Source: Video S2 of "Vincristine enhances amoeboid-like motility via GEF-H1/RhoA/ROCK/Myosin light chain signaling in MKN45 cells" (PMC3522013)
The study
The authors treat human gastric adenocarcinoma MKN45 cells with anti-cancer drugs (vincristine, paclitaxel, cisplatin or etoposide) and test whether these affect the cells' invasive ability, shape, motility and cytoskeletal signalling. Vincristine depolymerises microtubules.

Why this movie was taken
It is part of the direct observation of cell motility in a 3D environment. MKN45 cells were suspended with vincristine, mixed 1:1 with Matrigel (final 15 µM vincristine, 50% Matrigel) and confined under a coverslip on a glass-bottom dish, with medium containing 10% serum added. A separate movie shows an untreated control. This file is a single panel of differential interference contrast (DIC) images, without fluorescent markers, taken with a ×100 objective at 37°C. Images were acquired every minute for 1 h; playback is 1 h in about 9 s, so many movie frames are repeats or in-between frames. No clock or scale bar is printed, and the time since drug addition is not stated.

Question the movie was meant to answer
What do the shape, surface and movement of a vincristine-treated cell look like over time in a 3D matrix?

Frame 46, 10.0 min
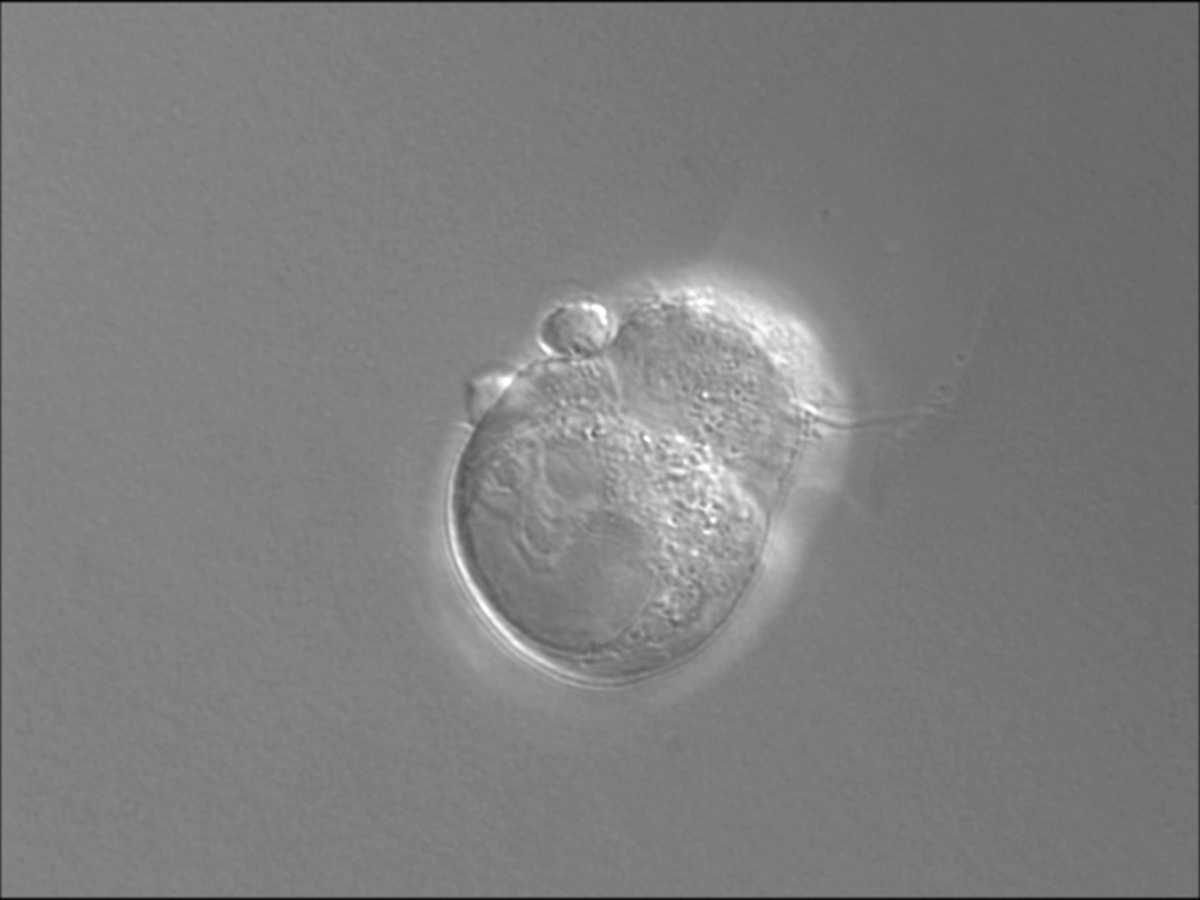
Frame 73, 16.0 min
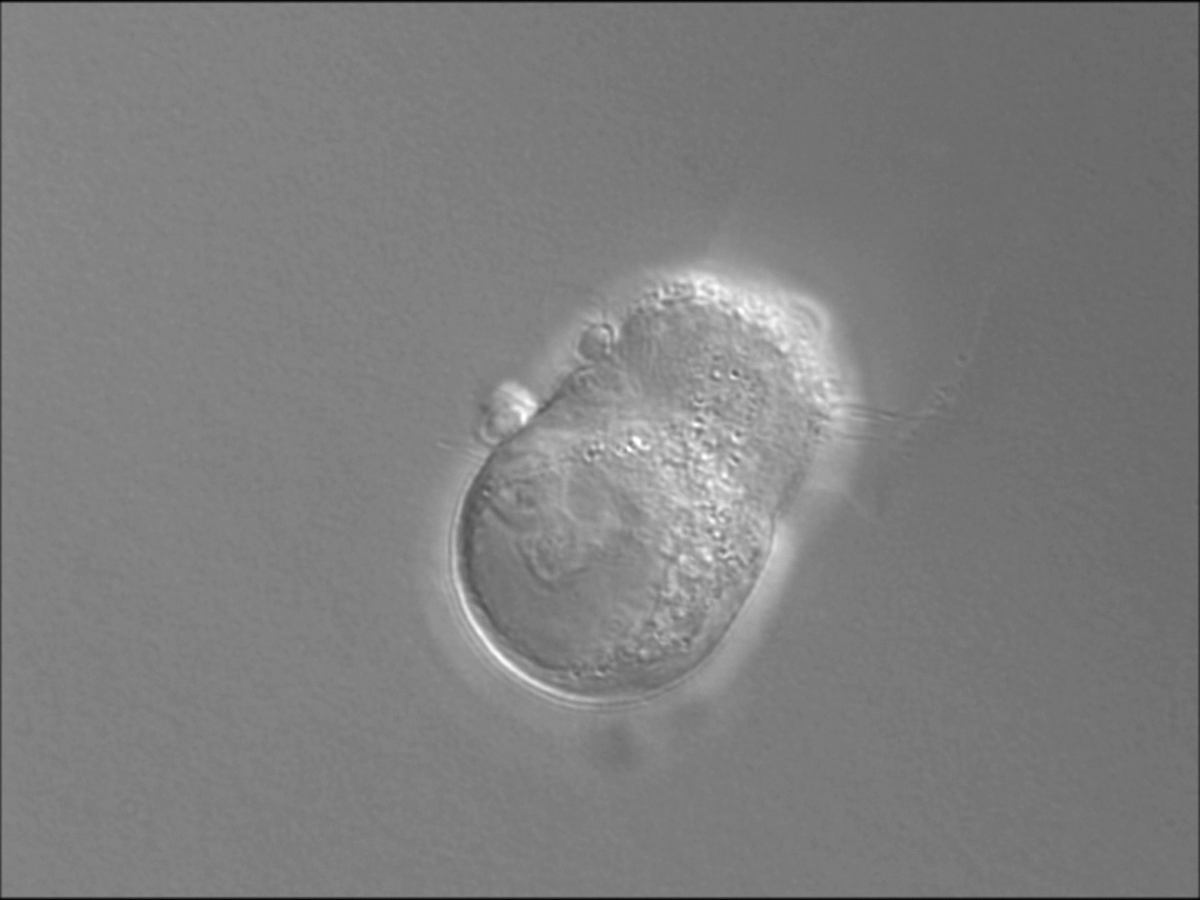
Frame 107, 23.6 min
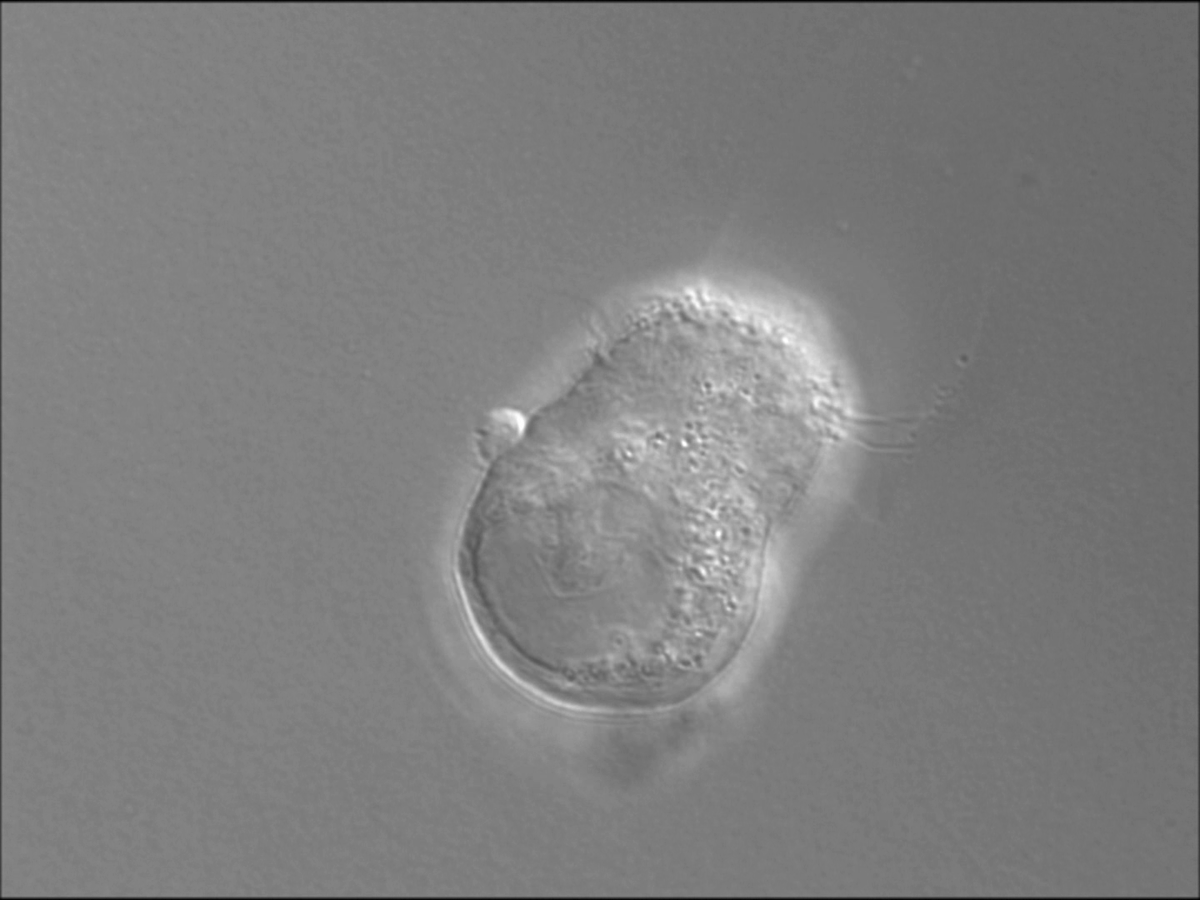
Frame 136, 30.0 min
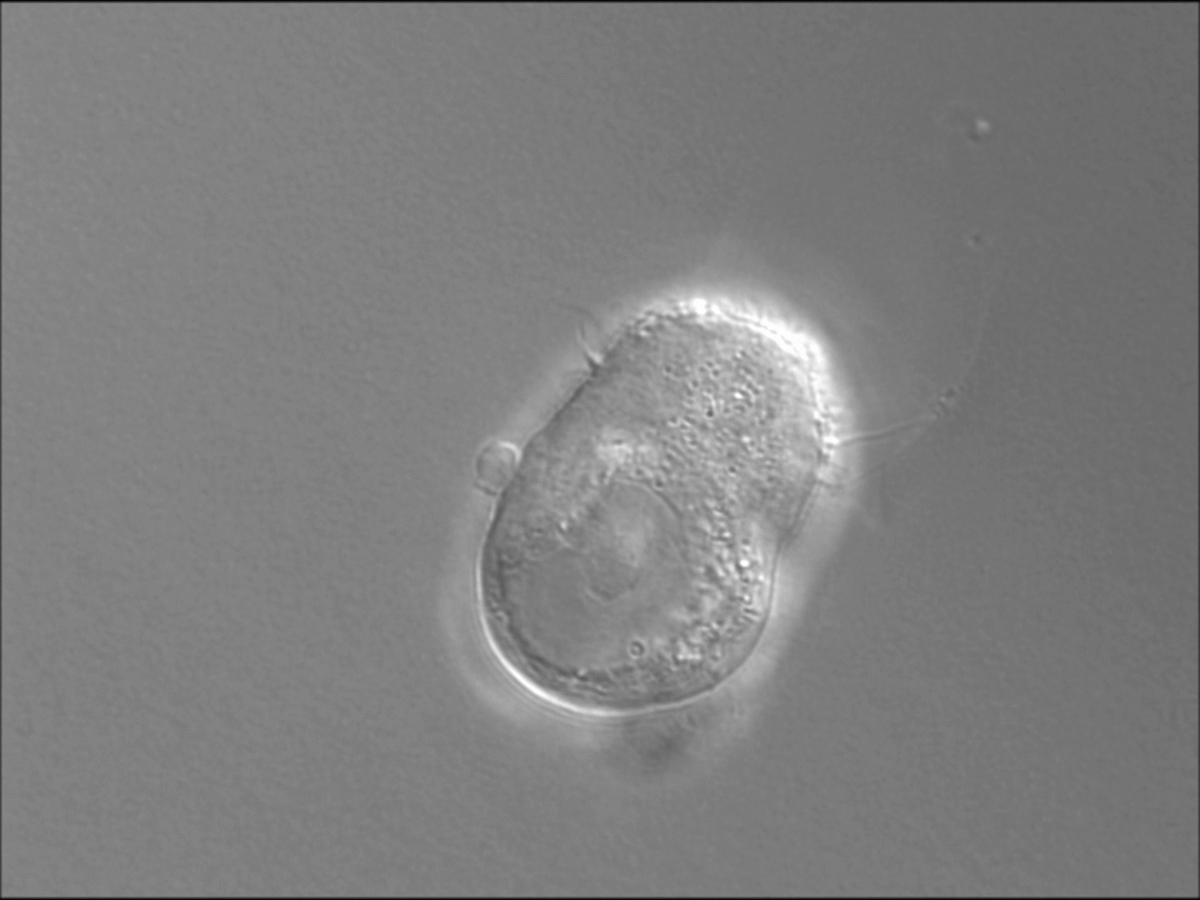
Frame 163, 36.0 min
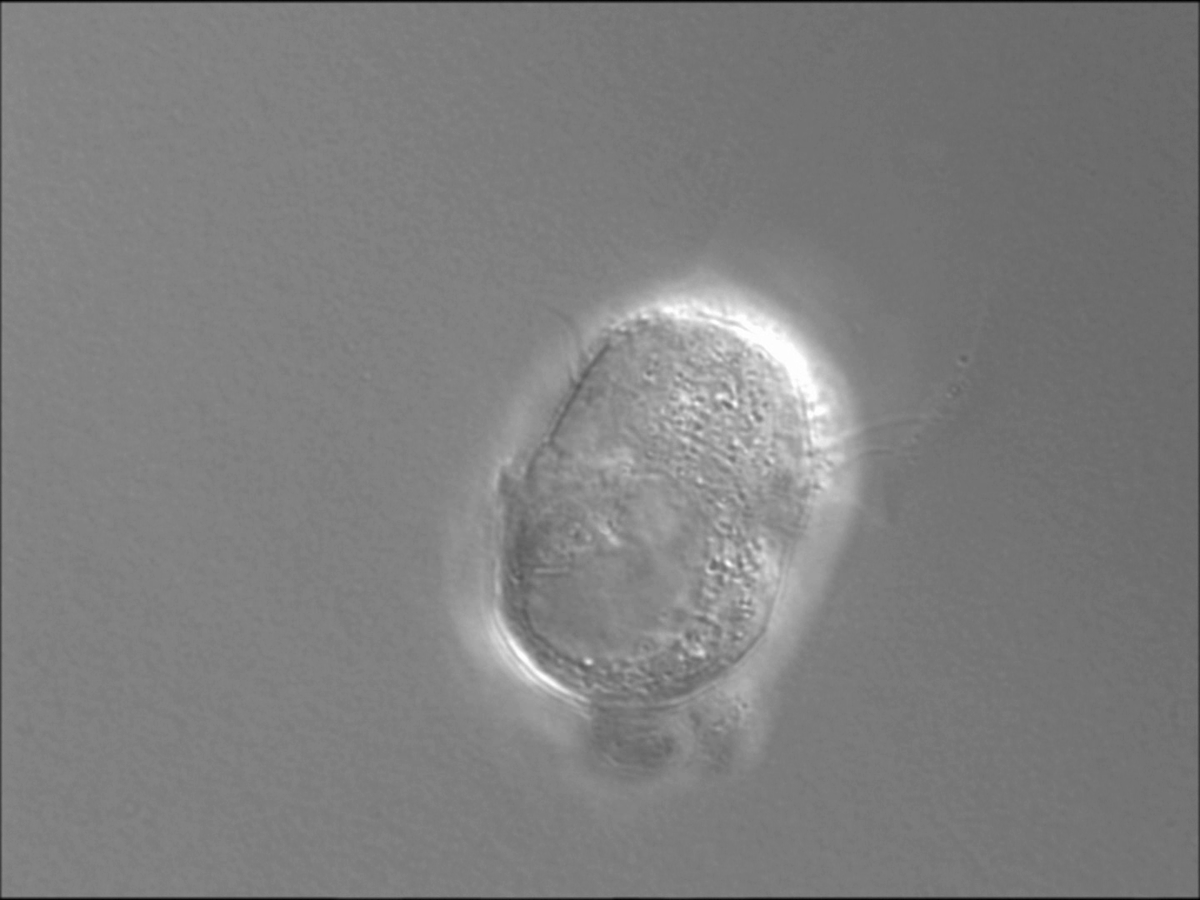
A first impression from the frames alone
The nuclear contour crosses the smooth lobe while keeping its orientation, so the 60° turn is probably not a rigid rotation. The V- or hook-shaped contour lies nearer the free flank at 10-24 min, is more central by 30 min and lies toward the fibre side at 52-60 min. By eye it moves sideways by roughly a third of a body length, more than the lobe outline does. Its apex keeps pointing the same way although the body's long axis turns by about 60°. A rigid in-plane pivot should rotate it. Inference: the cell rolls about an axis in the image plane, the nucleus moves or counter-rotates inside the lobe, or the outline is reshaped around a body that does not rotate. The contour is lost at about 36-44 min and the focus jumps at 45 min, so its identity across the gap is uncertain.

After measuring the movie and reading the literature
Cell outline turns, its nuclear half does not
In one vincristine-treated cancer cell, the long axis of the outline swings by nearly 60 degrees in an hour, but the contents of the half holding the probable nucleus do not turn with it and instead drift sideways across the cell.

Two limits come first. One DIC plane with drifting focus cannot separate rolling from internal flow, and the contour called the nucleus is lost before the focus jump, so the early and late hooks may differ. No test of cause was possible.

The first reader argued that this vincristine-treated cell had not simply pivoted. In this one cell the measurements agree. The outline's long axis turns 58° counter-clockwise in an hour, and still about 58° after blebs are removed. The hook moves sideways by about 0.35-0.4 body length, three times the outline's shift. Over short spans it turns slightly the other way, by 16° between 8 and 20 min and 10° between 45 and 60 min.

Tracking the granules makes the case without the hook. A whole-cell fit gives only about 10° of turn, but this hides two opposite halves. The nuclear lobe turns clockwise in 55 of 59 minute-steps. The upper lobe turns counter-clockwise in 44 of 57, at about the outline's own rate. So the upper lobe may follow the outline, and only the nuclear lobe clearly does not. The pattern survives stricter edge exclusion, appears on both sides of the focus jump and does not depend on the measured axis; rigid synthetic turns give equal rotation in both halves.

Some results go against a steady stream. The upper half reverses at 20-30 min, and after 45 min the lower pole moves nearly as fast as the waist. Minute-steps are not independent, so the counts show persistence, not significance.

The second treated cell shows a weaker, intermittent version, absent in its first ten minutes; the one control does not show it. That cell is nearly round, so its axis turn means little, and the control also has outline swings of 14-25° with less interior turn. With two treated cells, one control and a test chosen afterwards, no drug effect is claimed.

The best reading is that the outline is reshaped while the nuclear-lobe contents are carried sideways. Internal flow and rolling are about equally likely; two touching cells turning like gears is not excluded.

The paper reports blebbing, amoeboid-like motility; Figure 2C shows three stills without marking a turn. The nearest known result is the shared rotation of nucleus and cytoplasm in Caco-2 cells, even in nocodazole. Contraction of loosely attached cells after microtubule loss could drive the reshaping. What is left as new is the opposite turning of the two halves. Fast 3D imaging with labelled chromatin and membrane would decide it.

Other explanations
1. Rigid in-plane pivot: rejected (<3%); it needs equal CCW turn in both lobes, and the nuclear lobe turns the other way.
2. Roll about the long axis, with depth blur and reshaping: about 40%. FOR: blebs enter and leave focus; hook goes V, disc, lost; a rolling body seen through some depth moves fastest at its middle and gives opposite curls with no net turn. AGAINST: in a thin plane a rigid roll is uniform sideways motion; the upper pole moves the opposite way (-1.2 px/min) and fibre contact stays put until 44 min. Some in-plane turning of the upper lobe would explain the former. Focus drift mimics part of the case for it.
3. Internal circulation or nuclear counter-turn: about 42%. FOR: opposite curls; slow cortex beside a moving interior at 6-18 min. AGAINST: upper-half reversal at 20-30 min, fast lower pole after 45 min.
4. Two touching cells turning like gears: about 10%. FOR: two lobes, opposite curls, upper lobe turning with the outline. AGAINST: smooth outline and no visible interface at 32-44 min, one clear region (by eye only).
5. Focus or tracking artefact alone: about 4%; pattern present on both sides of the jump and synthetic tests correct.
6. Different hooks before and after 45 min: open; the granule result does not need identity.

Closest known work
Nearest: PMC12387757 (opened, passages): in isolated Caco-2 cells nucleus and cytoplasm rotate together, about 50°/h, actin-dependent, unaffected by nocodazole. Same: contents turning independently of the microtubules, at a similar rate. Differs: spread cells on glass, one shared direction. Left as new: oppositely turning halves in a two-lobed blebbing cell in gel whose outline reorients, in 1 cell (weaker in a second).
PMC2705188 (opened): nocodazole makes non-adhering cells contract through RhoA/ROCK; a plausible driver of reshaping; no tracking of contents against outline in the parts read.
PMC6803361 (opened, passages): cortical flow across the short axis in compressed C. elegans embryos and counter-rotating halves in rga-3 RNAi; similar geometry, but cortical, dividing and dependent on astral microtubule signals.
PMC4328143 (opened, one reference passage): contractility-driven amoeboid motility; no match in what was read.
PMC4275901 (abstract only): myosin-driven deformation of suspended fibroblasts.

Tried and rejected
Halo-inflated outline (about 40°), replaced by a finer filter and checked for blebs. Two runs returned nothing; a check was rerun in smaller pieces. Hook matching across 24-44 min was unreliable. My earlier statement that the contents as a whole barely turn was too wide: it averaged two opposite halves. The claim that both poles are nearly still was also too wide: after 45 min the lower pole moves. A rigid model hardly improved on translation. S3 as a clean repeat of the axis mismatch was dropped because the cell is nearly round. No microns: no scale is printed.

